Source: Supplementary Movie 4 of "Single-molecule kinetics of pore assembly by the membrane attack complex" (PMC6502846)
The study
The authors use rapid atomic force microscopy (AFM) to follow the membrane attack complex (MAC), a pore built from the complement proteins C5b6, C7, C8 and C9. It is cell-free: purified human proteins are added in that order to a flat lipid bilayer made from E. coli lipid extract.

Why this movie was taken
It follows a single site on the membrane, cropped from a larger AFM recording, from before a pore is first detected there. Nothing is fluorescent; colour shows surface height, apparently from dark red (low) to yellow (high). Top panel: the AFM crop, with an axis in nm (0 to 80); the uniform area outside the central circle is masked. Bottom panel: average height of the crop (arbitrary units) against time in seconds, as grey points; a red fitted line and green dashed lines come from the authors' analysis. Related recordings were made at 30 °C and 6.5 s per frame, which fits this plot but is not printed. Time zero is the start of this crop, not necessarily C9 addition.

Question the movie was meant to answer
How do the shape and average height of a single site change over time, and over what timescale?

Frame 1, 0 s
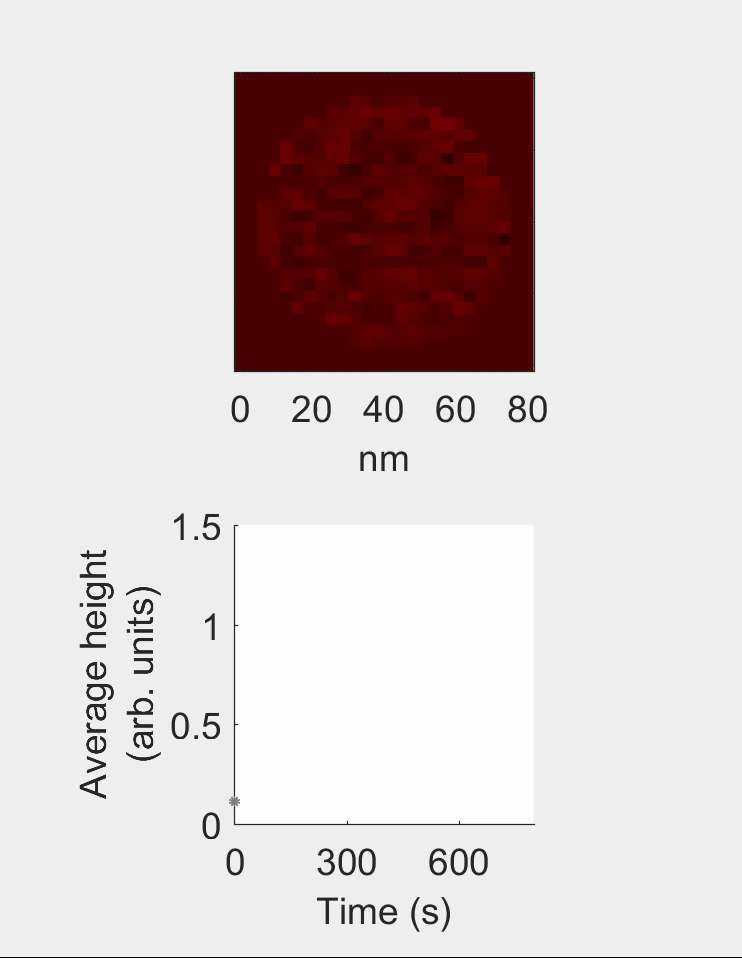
The membrane attack complex is the immune system's hole punch for bacteria, and here purified human proteins build it on a bilayer of E. coli lipids, without cells or complement regulators. From earlier structural and biochemical work, C7 binding makes C5b6 lipophilic and anchors it to the membrane. C8 then joins and begins to penetrate the bilayer, and C5b-8 recruits C9. The first C9 inserts and offers a binding edge to the next, so C9 adds in one direction until about 18 copies, with C5b-8, form a ring around a roughly 10 nm lumen. The ring stands about 10 nm above the lipid, so growing protein mass should raise the average height at this site. The experiment asks how quickly one pore starts and completes, which ensemble measurements blur together.

For now, this site carries no detectable pore. The membrane is nearly flat, with only faint, patchy height variation that looks like scanning noise, no arc or ring, and an average height near 0.1 on a scale reaching 1.5. This does not prove the lipid is bare: a C5b-8 precursor could be diffusing too fast, or be too small or loosely held, for the tip to resolve. Whether C9 is already present cannot be told from this frame.

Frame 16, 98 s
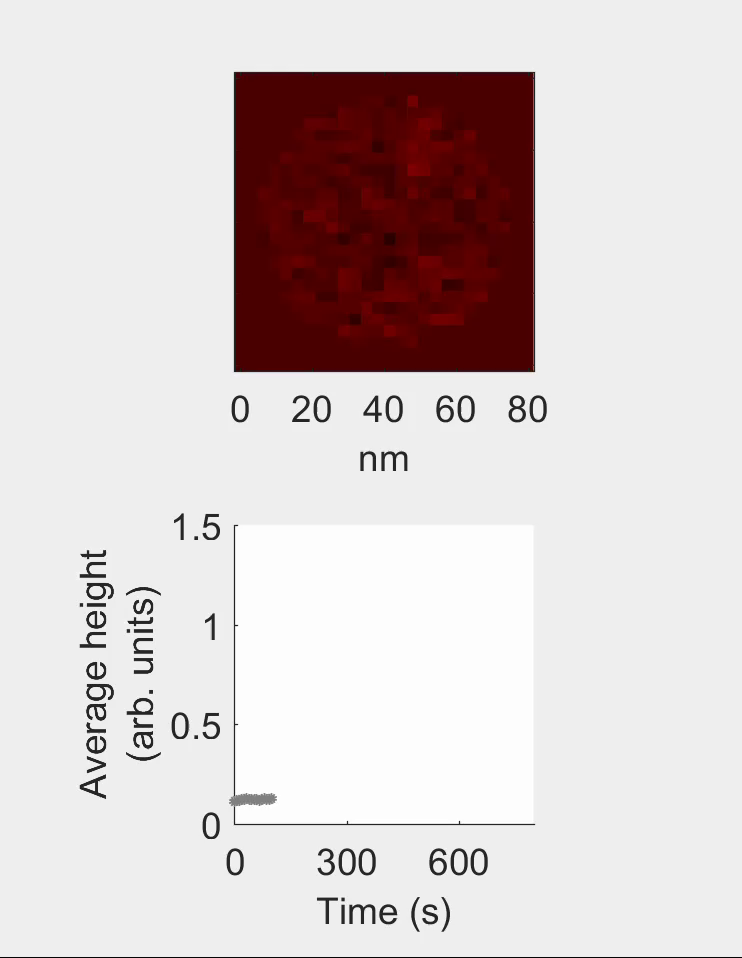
No pore has begun to assemble here in the first 98 s: the membrane stays flat and the average height holds near 0.13 over 16 consecutive scans. Most raised specks change place from scan to scan, as scanning noise does. The exception is a very faint elevation just off the centre, which recurs in every scan from about 59 s. It is barely above the noise and has no outline, so it could be a precursor that keeps visiting this spot too briefly to be resolved, or a slight unevenness of the bilayer.

The steady baseline does add something to the first frame. A membrane-inserted C9 arc should stay put and gain height as subunits join, so any stable assembly large enough for the tip to detect is probably absent. The site is therefore still waiting for a start, though which step it awaits is hidden: C5b-8 may not have arrived or settled, or it may be present while the first C9 has yet to insert. This wait cannot be read as an initiation time, because the moment of C9 addition is unknown.

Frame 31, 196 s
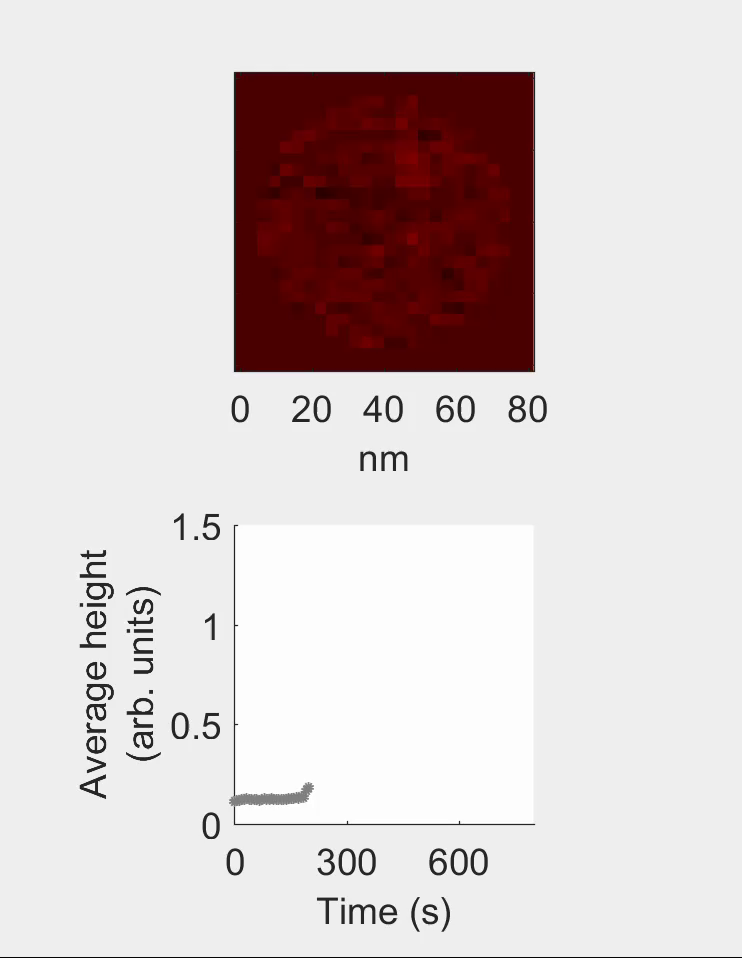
The site may be leaving its waiting state, but no pore is recognisable yet. Two brief signals stand clearly above the noise: a small speck near the centre at 137 s and a streaky patch at 189 s, each gone in the next scan. They fit protein that crosses or touches the site without being held, such as a mobile C5b-8, although a passing contaminant would look the same. The faint off-centre elevation continues until about 157 s, fades, and reappears weakly at 196 s, so it still cannot be called a precursor.

The plotted average climbs from about 0.14 at 183 s to nearly 0.19 at 196 s, but this is not evidence of protein at 196 s. Each plotted point is the mean of five scans, two of them later, and the map at 196 s has an average of only about 0.13, its baseline value, with no arc. First C9 molecules inserting beside C5b-8, the step that gives later C9 an edge to bind, is therefore a possibility that this scan does not yet show.

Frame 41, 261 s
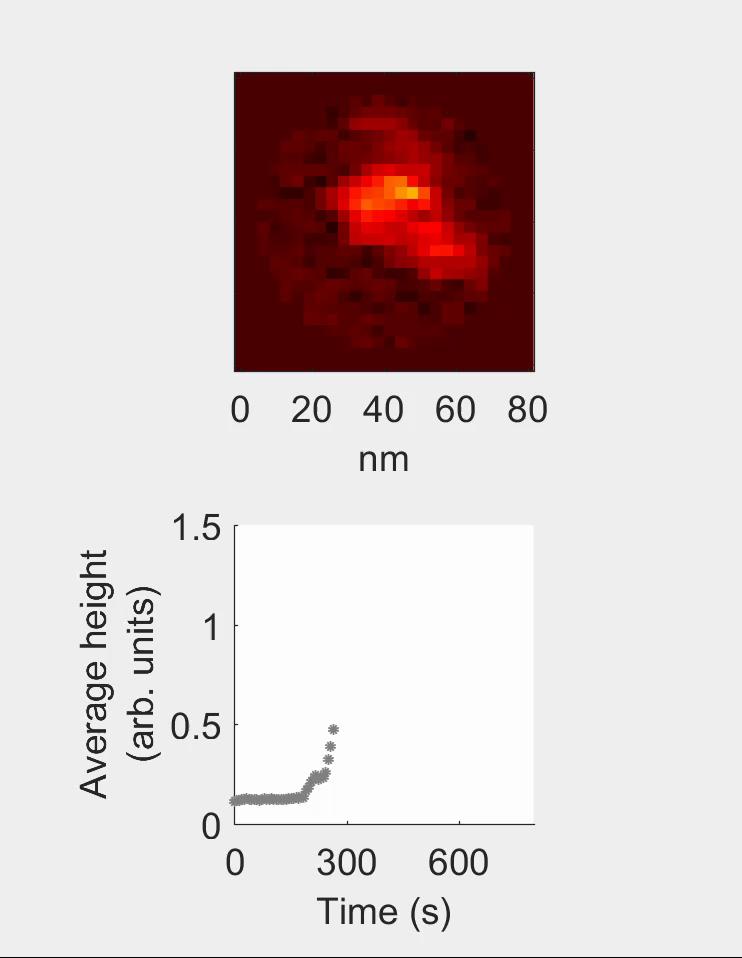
Protein has now settled at this site and is accumulating: probably C5b-8 with its first C9 molecules, followed by faster C9 addition. It appears abruptly at 202 s as an elongated, two-lobed feature about 32 nm long. From 209 to 241 s only a smaller central patch is left, changing outline in every scan, as expected if a partial assembly is shifting or turning in the fluid bilayer, or being nudged by the tip. The second lobe is visible again from 248 s.

Taken scan by scan, average height jumps from 0.13 to 0.31 at 202 s, falls back to 0.20-0.27 until 248 s, then doubles to 0.54 by 261 s. The smoothed trace shows this as a shelf near 0.24. A pause followed by acceleration fits a slow first C9 insertion that opens the way to quicker additions, but a second complex that left and returned would also leave a shelf, and height alone cannot count subunits.

No ring or lumen is visible yet. At 261 s the protein forms a tall central mass with a lower lobe, spanning about 45 nm, wider than one MAC (roughly 24 nm). Motion during the scan or a second complex alongside could explain this.

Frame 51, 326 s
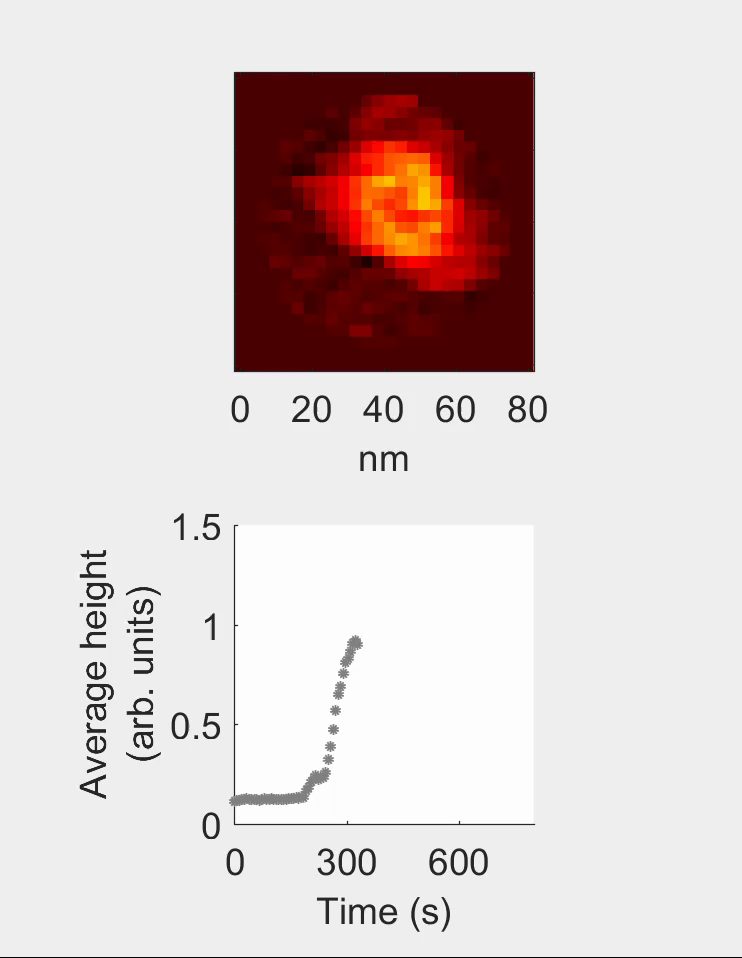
C9 has now probably built a ring here: the growing assembly has become a recognisable MAC. At 274 s the tallest protein lies along one side, by 287 s a raised rim surrounds a lower centre, and from 307 s that rim is nearly even all round. This order fits C9 adding to an exposed edge, but an open arc is not shown. A gap in the rim at 294 s is a thin strip along the scan lines that is absent at 287 and 300 s, so a scan disturbance or a brief movement explains it better. The rim measures about 17 nm from crest to crest, matching the 17 ± 2 nm that AFM gave for MACs on E. coli (PMC6376327). Its centre is about a third lower, probably because the tip cannot reach deep into the narrow lumen.

Scan by scan, average height climbs from 0.27 at 248 s to 0.93 at 307 s and then levels, as expected when few C9 sites remain. The main rise thus took roughly 60 s, which the smoothed trace stretches to about 80 s. If it represents most of about 18 C9s, each took around 3-4 s on average, a rough guess. The low lobe persists beside the ring, so it is probably attached or neighbouring protein rather than motion alone. Height cannot prove the ring is closed.

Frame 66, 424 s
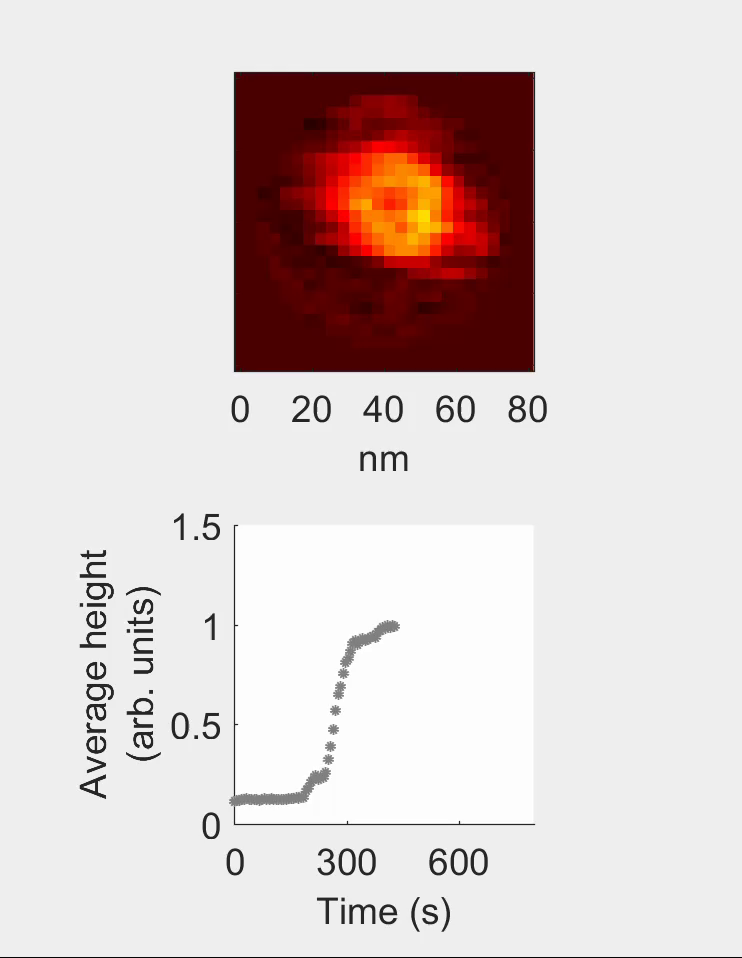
The new MAC now behaves like a finished, firmly inserted pore: the rim and its lower centre stay within 2-3 nm of the same place, with no clear widening, for almost 100 s. The early assembly, by contrast, changed outline with every scan. From structural work, each C9 in the ring contributes β-hairpins to a barrel spanning the bilayer, which would explain why the pore neither disperses nor wanders away. The brightest part of the rim varies between scans, so it does not mark a growing end.

Average height still creeps from about 0.91 to 0.94 by 359 s, then to nearly 1.0 by about 400 s, where it holds. Most of that gain lies outside the ring: the ring's own footprint rises by only about 4%, so late C9 additions could account for a small part at most. Material beside the ring supplies the rest. Some of it spreads along the scan lines at 378 and 391 s, always on the same flank, where most pores in the authors' parallel 30 °C recording also show a shoulder, so part of it is probably a scanning effect rather than protein. The low side lobe nearly vanishes at 339 s and then returns, so it is probably a mobile neighbour or loosely held protein rather than a fixed part of the pore.

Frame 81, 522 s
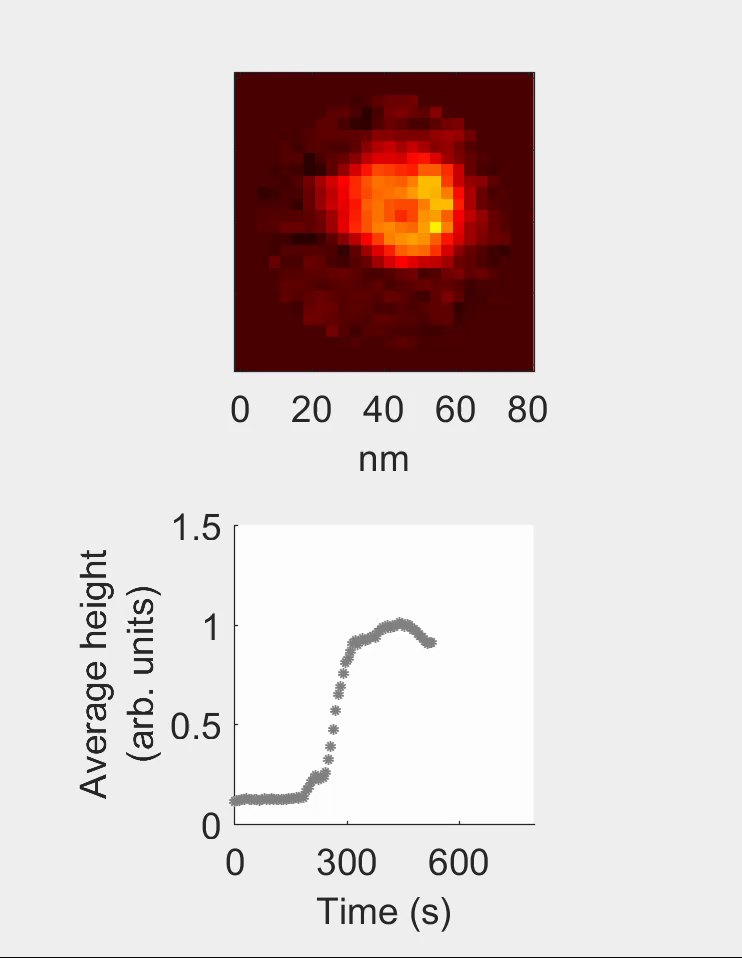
The completed MAC persists unchanged while the material around it loses height. The rim and its lower centre survive in every scan, shifting by only a few nanometres, but the average height peaks near 1.01 at about 440 s and then falls to roughly 0.91 by 509-522 s. Over the same period the ring's own footprint keeps its height to within about 1%, whereas the height summed around it drops by about a quarter. C9 is therefore not leaving the pore, in keeping with MAC assembly being described as irreversible (PMC9935631).

The low lobe beside the ring, clear until about 463 s, weakens by roughly 40%, yet that explains only about a quarter of the fall. The shoulder along the scan lines and a faint patch on another side lose similar amounts. Peripheral protein may have drifted away, detached or been pushed aside by the tip. A change in how the tip broadens the pore's edges could also thin the shoulder, but a general change in imaging force should have altered the ring too.

Because the ring's height was steady both while the average crept up to 1.0 and while it fell back, the crop's average is not a measure of the pore alone.

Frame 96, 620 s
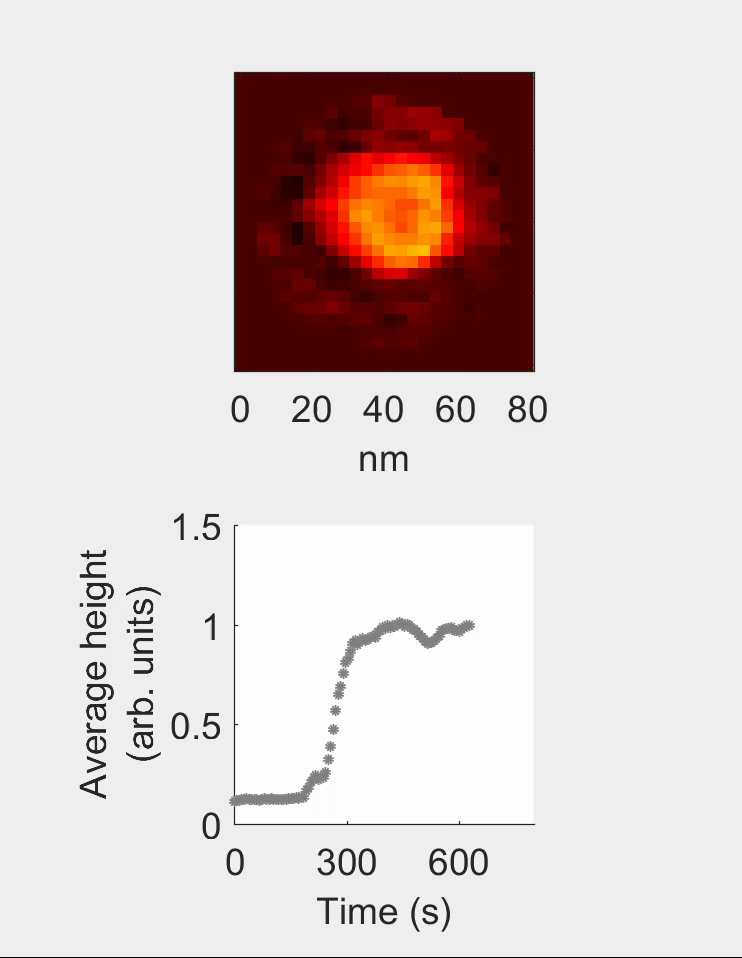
The MAC remains a stable, inserted pore, now more than 300 s after its ring first became recognisable. Every scan shows a rim around a lower centre at nearly the same place, with no lasting widening. The rim looks distorted and weaker on one side at 535 s but is round again by 554 s, so this is better explained by a scan disturbance or brief movement than by the ring opening.

Average height nevertheless recovers from 0.91 to about 0.98 by 574 s and reaches about 1.0 by 620 s. The low lobe does not regain its earlier height and the faint patch on another side fades further, so the protein that was lost has not simply come back. The recovery is mainly in the shoulder and the rest of the ring's outer flank, while the ring's own footprint changes by only about 3%. The swings in the average therefore report the pore's surroundings, most likely changing tip broadening of its edges, perhaps with transient protein there. C9 leaving and rejoining is unlikely, since the ring holds its height through both the dip and the recovery.

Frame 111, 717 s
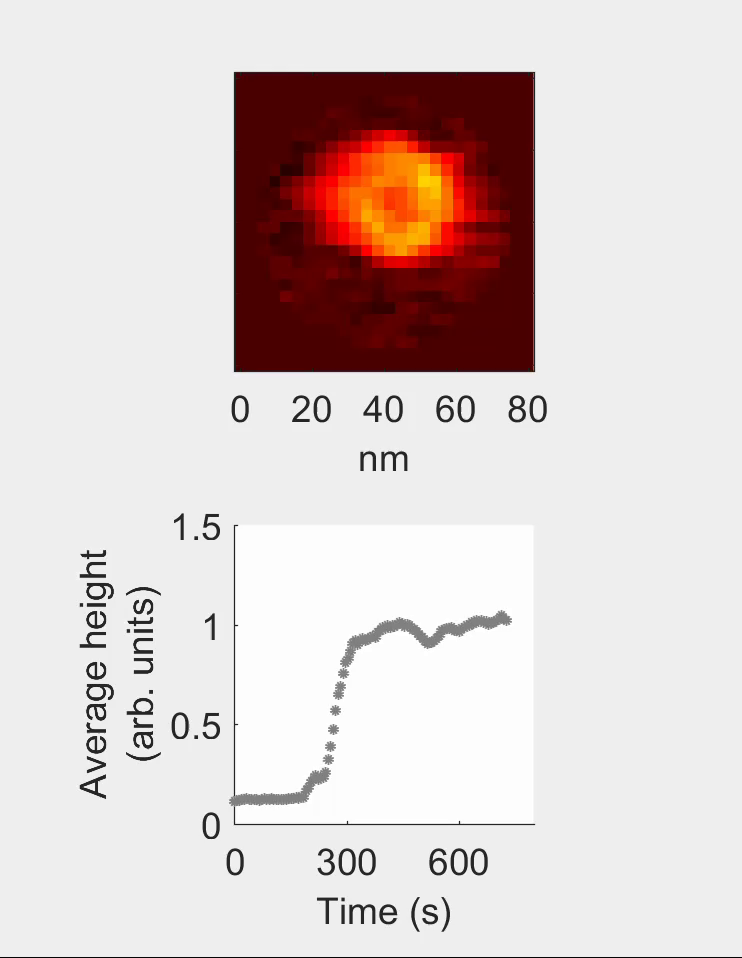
The MAC stays assembled and in place, with no sign of further growth or disassembly more than 400 s after its ring first became recognisable. In every scan, rim protein surrounds a lower centre, most distinct at 704 and 717 s, and the ring shifts by only a few nanometres without lasting widening. The tallest part of the rim changes from scan to scan, which again argues against a growing end.

Average height edges from 1.0 to about 1.02 by 639 s, touches 1.05 near 704 s and is about 1.03 at 717 s. The ring's own footprint does not rise over this time, so the drift does not show that C9 is being added. The shoulder beside the rim persists, varying in extent. It lies along the scan lines, and in the authors' parallel 30 °C recording most pores share a shoulder on this same side, so uneven tip shape or feedback is a better explanation than protein fixed to this pore. Short streaks on the other side at 717 s follow scan lines too, fitting unstable tip contact or briefly passing protein.

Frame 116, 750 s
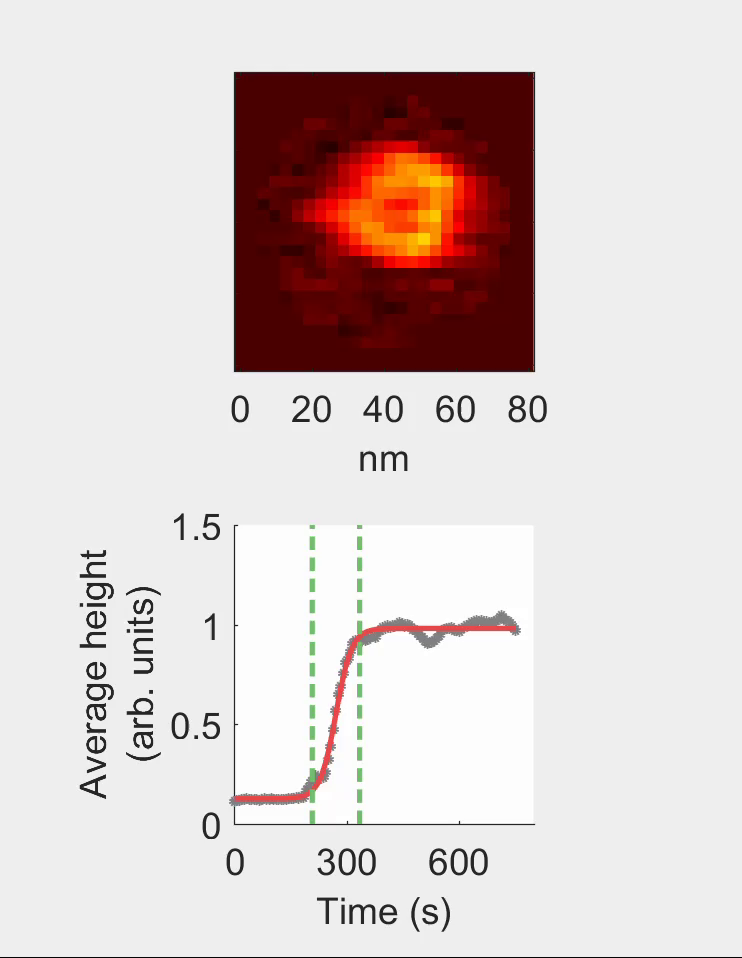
The MAC ends the recording as it has been since about 307 s, a stable pore with rim protein around a lower centre. Average height slips from 1.03 to about 0.98, within its earlier swings, and the ring's own footprint is unchanged, so nothing suggests C9 loss. The map is identical at 743 and 750 s, so the latter adds no evidence of persistence.

The authors' fit rises once, to a plateau near 0.98 that includes both the ring and the material around it. The ring's own footprint was already close to its lasting height by about 307 s. The dashed lines, near 209 and 333 s, probably mark the start and end of assembly, about 125 s apart. My 60 s and 3-4 s per C9 covered only the steep part; over the whole window, 18 C9s would average about 7 s each, including any slow first insertion. The smooth fit passes over the early pause, and the five-scan averaging of the heights stretches the window somewhat.

In the wider study, addition of the first C9 is the kinetic bottleneck. Later structural work shows CD59, which protects host cells, deflecting the hairpins of C8 and the first C9 (PMC9935631), so a slow first step would give it time to block the pore.

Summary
The membrane attack complex forms when membrane-bound C5b-8 recruits C9. From other work, each inserted C9 offers an edge to the next, until about 18 form a ring around a roughly 11 nm barrel (PMC6294249). Here the bilayer showed no lasting protein, with average height near 0.13, until 196 s; only a very faint recurring elevation and brief signals at 137 and 189 s stood out. Protein appeared abruptly at 202 s as a two-lobed feature, then stayed low and restless from 209 to 248 s. It then accumulated steeply: scan by scan, height rose from 0.27 at 248 s to 0.54 at 261 s and 0.93 at 307 s. A rim around a lower centre was visible by 287 s and nearly even from 307 s, about 17 nm from crest to crest, as AFM found for MACs on E. coli (PMC6376327). The plotted average then varied between 0.9 and 1.05 to the end, but the ring's own footprint kept its height to within a few percent; the swings came mainly from material or tip broadening around it. The pore stayed in place for over 400 s. Individual C9 insertions, an open arc and ring closure were not resolved.

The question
The movie answers this clearly for average height and partly for shape. The site went from flat membrane (0 and 196 s), through a changing protein mass (202-281 s), to a lasting ring-like pore (287 s onward; also 424, 620 and 750 s). The plotted height rose from near 0.13 to 0.98, fitted by a single sigmoid; the scale is arbitrary, so the ratio does not measure added protein. The trace is a mean over five scans, which blurs timing by about 13 s either way. In individual scans the steep part took about 60 s, and the fit's dashed lines, near 209 and 333 s, give about 125 s if they mark start and end. Initiation time cannot be read, because C9 addition is not timed, and one site cannot give the spread between pores.

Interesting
The pause at 209-248 s could be C5b-8, or its first C9, waiting before faster C9 addition. It is present in individual scans, not only in the smoothed trace, but it follows a taller scan at 202 s, so a second complex coming and going is also possible. Confidence is low. Aligning unsmoothed traces from many sites, and varying C9 concentration, would test whether the pause recurs and what limits it.

The early assembly changes outline between scans, whereas the ring's centre wanders by only about 1 nm. Insertion of more C9 hairpins might slow its movement; confidence is moderate for the change, low for the cause. Tracking assemblies at different tip forces, and using C9 locked against insertion, would separate anchoring from tip pushing.

The pore has a low companion lobe, already visible at 202 s, which persists beside the finished ring and weakens after about 463 s. It could be a second, stalled assembly or loosely held protein; confidence is low. Wider crops of the same recording would show where it came from and went. The shoulder on the ring's other flank is different: most pores in the parallel 30 °C recording share one on the same side, so it is probably a scanning effect rather than C5b. Rotating the scan would confirm this.

